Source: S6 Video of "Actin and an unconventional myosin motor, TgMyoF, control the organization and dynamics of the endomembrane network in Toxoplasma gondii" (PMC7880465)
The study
The authors fluorescently label organelles of the secretory pathway in living T. gondii parasites growing inside human foreskin fibroblasts, and test what actin and the unconventional myosin motor TgMyoF do in organelle position and vesicle transport.

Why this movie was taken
It looks at the rhoptries, club-shaped secretory organelles used in host cell invasion. The TgMyoF-AID parasites carry TgMyoF fused to an auxin-inducible degron and express Rop1-NeonFP, a fluorescent rhoptry protein (shown in white on black). Left: ethanol, the control. Right: auxin (IAA), which depletes TgMyoF. The caption gives 18 h of treatment before imaging; a related figure legend says 15 h. Live widefield imaging at 37 °C, 10 frames per second, played at 60 per second; the file seems to contain repeated frames, so exact time per file frame is unsure. No clock is printed. Parasite outlines and apical ends are not marked. Scale bar 5 µm.

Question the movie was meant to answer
Where is the Rop1 signal, how does it behave over time, and does this differ between control and TgMyoF-depleted parasites?

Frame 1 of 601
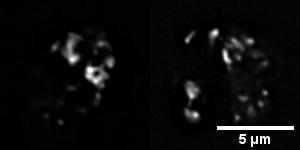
Rhoptries are the organelles *Toxoplasma* discharges into a host cell as it invades. Each is a club with a bulb and a narrow neck, and in other work a mature parasite holds roughly a dozen bundled at its apical end, necks toward the conoid. Rop1, a bulb protein, travels through the ER, Golgi and endosome-like compartments into immature pre-rhoptries, so the reporter can mark both finished bulbs and cargo on its way. Earlier studies link rhoptry anchoring to the surface protein ARO, which binds TgMyoF; the motor, with actin, may therefore carry or hold rhoptries at the apex. Removing TgMyoF tests this inside living parasites.

In the control, most Rop1 sits in a few large clusters: an elongated mass with a bright end, and a ring around a dark centre, perhaps a rhoptry bundle seen end-on. A few dim puncta lie away from them and could be pre-rhoptries or out-of-focus organelles. In the TgMyoF-depleted parasites, Rop1 is split among many separate short rods and spots, although two compact clusters remain. That suggests looser bundling, but without outlines or apical markers I cannot call these rhoptries misplaced, and one frame says nothing about movement.

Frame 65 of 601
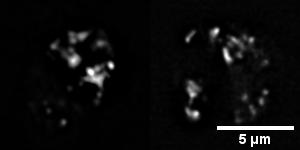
The control rhoptries are mobile within their clusters: over these few seconds at most, the Rop1 bodies rearrange while each cluster stays roughly in place. The elongated mass resolves into a stable bright end and separate pieces beyond it, and the ring loses its dark centre and becomes a compact, branched mass. That weakens my idea of a fixed bundle seen end-on; the hole was more likely a passing gap between bulbs. Neighbouring bodies barely shift, so focus drift alone is unlikely. A faint body near the ring gives way to small puncta, possibly pre-rhoptries, though I cannot trace them individually.

In the TgMyoF-depleted parasites, the brightest rods and both compact clusters scarcely move, while the dimmer bodies still shift and change shape. The control motion could therefore be partly TgMyoF-driven pulling on tethered organelles, but some movement survives depletion, probably from diffusion or other forces. One field per condition cannot separate these.

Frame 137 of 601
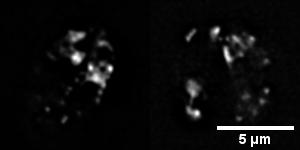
The control rhoptry material keeps reshaping around a few points that hardly move. In the former ring cluster, two bright Rop1 bodies stay almost in place while the material between and below them flexes. A trailing arm briefly looks continuous, then resolves into a row of puncta. These could be pre-rhoptries or small Rop1 carriers lying close together, or a thin tubule swinging through focus; widefield imaging cannot decide. A small dark gap now opens between the bright bodies, again fitting a transient space. Beside the elongated mass, a separate body fades late in the interval, leaving faint material; it may have moved out of focus. Small puncta farther away also shift, without a clear shared direction.

In the TgMyoF-depleted parasites, the bright rods keep their positions and angles, and the two compact clusters still hold theirs. Dim puncta jostle locally. This strengthens the contrast in motion, probably reflecting loss of motor-driven pulling, though rod size, maturity or crowding could also limit movement.

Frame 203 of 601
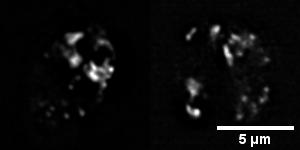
The control rhoptries keep swinging and bending without their clusters travelling. In the former ring cluster, one of the two bright Rop1 bodies lengthens into a rod that joins the mass below and then tilts, while the other stays compact and nearly in place. I called both steady points earlier; the first is better read as an elongated rhoptry pivoting through focus, seen more end-on before and more side-on now. Such pivoting would fit a body held at one end and pulled or buffeted at the other, but no anchor is visible. The trailing row of puncta fades. Farther away, a short, two-lobed Rop1 body tumbles in place, then parts: one punctum stays while the other makes a brief, nearly straight move of about 0.7 µm to where a fainter punctum lay, leaving them about 1 µm apart. This is the most run-like shift so far, as a motor-drawn carrier might make, though two neighbours separating by chance could look the same.

In the TgMyoF-depleted parasites, the rods hold position and angle, and the compact clusters stay put apart from slight reshaping. Dim puncta make only small local shifts. The motion contrast therefore persists, consistent with lost motor-driven pulling, but still without proof of cause.

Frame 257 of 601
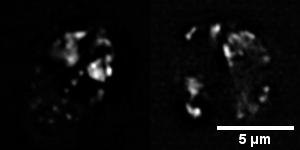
The control rhoptries regroup locally, with bodies that looked joined coming apart. In the former ring cluster, the elongated rod and its neighbours draw into a compact mass while the links to the other bright Rop1 body disappear, leaving a clear gap. That body hardly moves, so the two may be separately held rhoptries or bundles that only overlapped before. A thin arm below the mass lengthens, then breaks contact, leaving a faint separate body. On the other side, linked puncta end as a spaced row, which fits small carriers or pre-rhoptries on a shared path, or a tubule slipping partly out of focus. In the elongated mass, the bright end that had stayed compact since the start dims and blurs without moving away, probably because its rhoptries tilt or sink out of focus. The opposite end tilts into a short rod, and a strand now bridges the two.

In the TgMyoF-depleted parasites, the bright rods and compact clusters stay put, but dim bodies nearby realign into short arched rods and some distant puncta fade. Depletion therefore probably restricts motion without abolishing it.

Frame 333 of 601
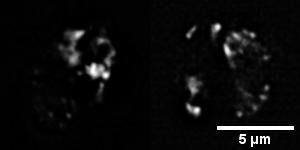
The control rhoptries reconnect as readily as they separate. In the former ring cluster, the bright Rop1 body that had stood apart soon touches the main mass again, looks briefly like an upright rod, then rounds up and settles slightly lower. The gap I read as possibly separating two independently held bundles was therefore transient, and this body also tilts. Above it, separate pieces become a nearly continuous curved chain around a dark space, perhaps rhoptries or pre-rhoptries lying along another organelle or the parasite's edge. Below, the faint body stretches into a thin rod, joins the cluster by a fine thread for a moment late in the interval, then ends just short of it, so it may be a flexible arm rather than a released body. The spaced row of puncta briefly aligns into a short streak, then all but one fade, so a shared path or a tubule leaving focus both remain possible.

In the TgMyoF-depleted parasites, the bright rods and compact clusters still hold position. The dim arched rods break up into smaller spots and distant puncta shift locally, showing again that small Rop1 bodies keep some motion without sustained travel.

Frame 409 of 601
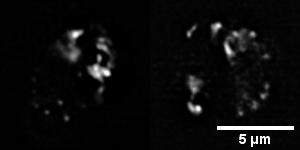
The control rhoptries show a track-like movement on the curved chain above the former ring cluster. A Rop1 body brightens partway along the chain, at the tip of a thin stalk rising from the bright body below, and climbs about 0.5 µm as the stalk breaks behind it. It then lengthens into a tilted rod and shifts inward by roughly another 0.3 µm before slowing. This fits a short motor-driven run along actin, or a tubule pulled until it parts, though neighbouring rods entering focus in turn could look the same. Meanwhile the main mass puts out a slanted rod into the dark space, which shortens to a small upright body that nearly detaches. That weakens my guess that another organelle fills this space, unless the rod lies at a different depth. The thin arm below shrinks to a spot, reconnects by a fine thread and thins again, which favours a flexible link, perhaps a tubule or narrow rhoptry neck. Distant puncta sharpen without a clear shared direction.

In the TgMyoF-depleted parasites, bright rods and compact clusters stay put, and only dim bodies rearrange beside them. None makes a clear comparable shift, consistent with motor loss but not proof of it.

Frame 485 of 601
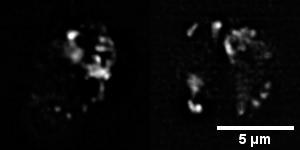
The control rhoptries now sway more than they travel. On the curved chain, the Rop1 body that had shifted earlier stays put as one of two roughly parallel rods, linked at their outer ends by a faint curved rim. Its inner end tips down, levels, arches and levels again, as expected if the rods were held along that rim, perhaps near the parasite's edge. My actin-run reading therefore looks weaker: pivoting could explain part of that shift. The small upright body persists above the main mass, tilting but not leaving, so it is probably a separate rhoptry. The bright body beside the mass merges into it as the mass broadens. The thin arm lengthens again, with a separate spot near its tip, possibly a carrier, though no release is resolved.

In the TgMyoF-depleted parasites, the bright rods and compact clusters still hold position, while dim puncta beside them rearrange locally. Persistent swaying only in the control fits motor-driven pulling, but differences in rhoptry packing remain possible.

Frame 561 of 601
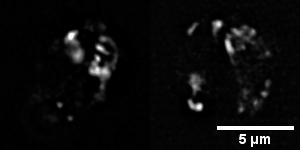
The control rhoptries keep pivoting locally. On the curved chain, the lower of the two parallel rods starts level, shortens to a body brightest at its inner end, then reappears as a thin slanted rod whose outer end has swung down and no longer visibly meets the rim. That weakens my idea that both rods are held at their rim ends: this one turns about its inner end or middle, whereas its neighbour still joins the rim. Foreshortening as the rod rotates through focus would explain the sequence. The rim now forms a smoother arc, perhaps an elongated Rop1 compartment or aligned rhoptries. Beside the main mass, a small punctum brightens, then disappears as the mass broadens; merging and leaving focus are both possible. The mass tilts, then forms two lobes, and its lower arm fades at the tip.

In the TgMyoF-depleted parasites, the bright rods and compact clusters still hold position while dim puncta regroup locally. This again supports restricted, not abolished, motion.

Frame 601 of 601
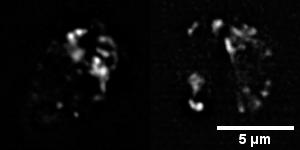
The control rhoptries keep reorienting to the end. The end of the elongated mass that began dim and is now its brightest part, compact for most of this interval, quickly opens into two Rop1 bodies. One stays near the original position while the other tapers away toward the curved chain. That end was therefore probably at least two overlapping rhoptries rather than the single tilting rod I described. In the main mass, the small upright body rejoins its neighbours as the mass narrows, and the thin arm nearly reaches the spot below, then separates again. A distant punctum shifts by roughly 0.4 µm in one brief step, then holds, as a short motor-driven carrier run might, though one step cannot exclude diffusion.

In the TgMyoF-depleted parasites, the bright bodies keep their places. An isolated short rod looks two-lobed and dim bodies regroup. The faint tail below the long rod, present since early in the movie, persists and looks longest in the last frame; it may be a rhoptry neck, a tubule or another body below focus. Overall, Rop1 bodies are more dispersed and less mobile after depletion, consistent with TgMyoF driving rhoptry motion directly or through actin, but apical mispositioning remains unproven here.

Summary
Rhoptries hold invasion proteins; in other work they bundle at the parasite's apex, and TgMyoF, working with actin, is a candidate to move or hold them. In this movie (601 file frames, real times uncertain, probably a minute or less), control Rop1 sits in a few large clusters plus scattered puncta. From frames 1 to 137 the ring-shaped cluster opened and regrouped; around 167 to 183 a distant body parted and one half moved about 0.7 µm. By 333 separated bodies had rejoined and a curved chain had formed. Between 337 and 409 one body climbed about 0.5 µm along it as a stalk broke, perhaps a motor-driven run, but by 485 to 561 pivoting explained much of the later motion there. In the elongated mass the originally bright end dimmed from about 203 while the opposite end brightened, then opened into two bodies by 601. The clusters reshaped without travelling.

In TgMyoF-depleted parasites, rods and compact clusters kept their arrangement while drifting together by about half a micrometre, probably whole-vacuole or stage drift. Only dim bodies clearly rearranged.

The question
The movie answers it partly. Control Rop1 is concentrated in a few clusters whose bodies pivot, join and separate (frames 1, 137, 333, 485, 601). After TgMyoF depletion, Rop1 is more dispersed among separate rods and spots, though two compact clusters remain, and bright bodies move little relative to one another. With drift corrected, the depleted pattern stays almost the same over 300 file frames (correlation about 0.94) while the control pattern changes much more (about 0.72). Reduced motion is the clearer difference and fits loss of motor-driven movement. The motor need not pull rhoptries directly: in other work TgMyoF loss also stills and compacts the parasite's cytosolic actin network (PMC13120683). Control bodies make brief shifts of about 0.4 to 0.7 µm, but long directed runs are not clear in either condition. Without outlines or apical markers, mispositioning cannot be judged. One field per condition, and widefield blur, leave parasite orientation, rhoptry packing and focus as alternatives.

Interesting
1. Control rods sit along a curved Rop1-positive rim (frames 333, 485, 601). They may attach to an elongated immature compartment or lie along the parasite's edge. Confidence is low to moderate. Label the inner membrane complex, ARO and uncleaved pro-rhoptry proteins, then image in 3D.

2. After depletion, dim bodies still rearrange while bright rods scarcely do, yet small bodies away from the clusters also move less than in the control (typically about 0.1 versus 0.2 µm in 20 file frames). Depletion may slow both, with small or immature carriers still diffusing or using another force while mature rhoptries are tethered or crowded. Confidence is moderate for the contrast, low for the cause, since dim bodies are also noisier. Track bodies by size with a maturity marker, and add actin disruption.

3. Fine Rop1 threads appear in both conditions. The control arm repeatedly joins and leaves its cluster (near frames 325 and 385). After depletion the threads are more lasting: a link between the compact clusters thins and flickers but is still seen at 409 and 457, and a tail below the long rod persists (203, 409, 601). They could be tubules, rhoptry necks or unresolved puncta. Confidence is low. Correlative electron microscopy would show structure, and photobleaching whether contents are shared.

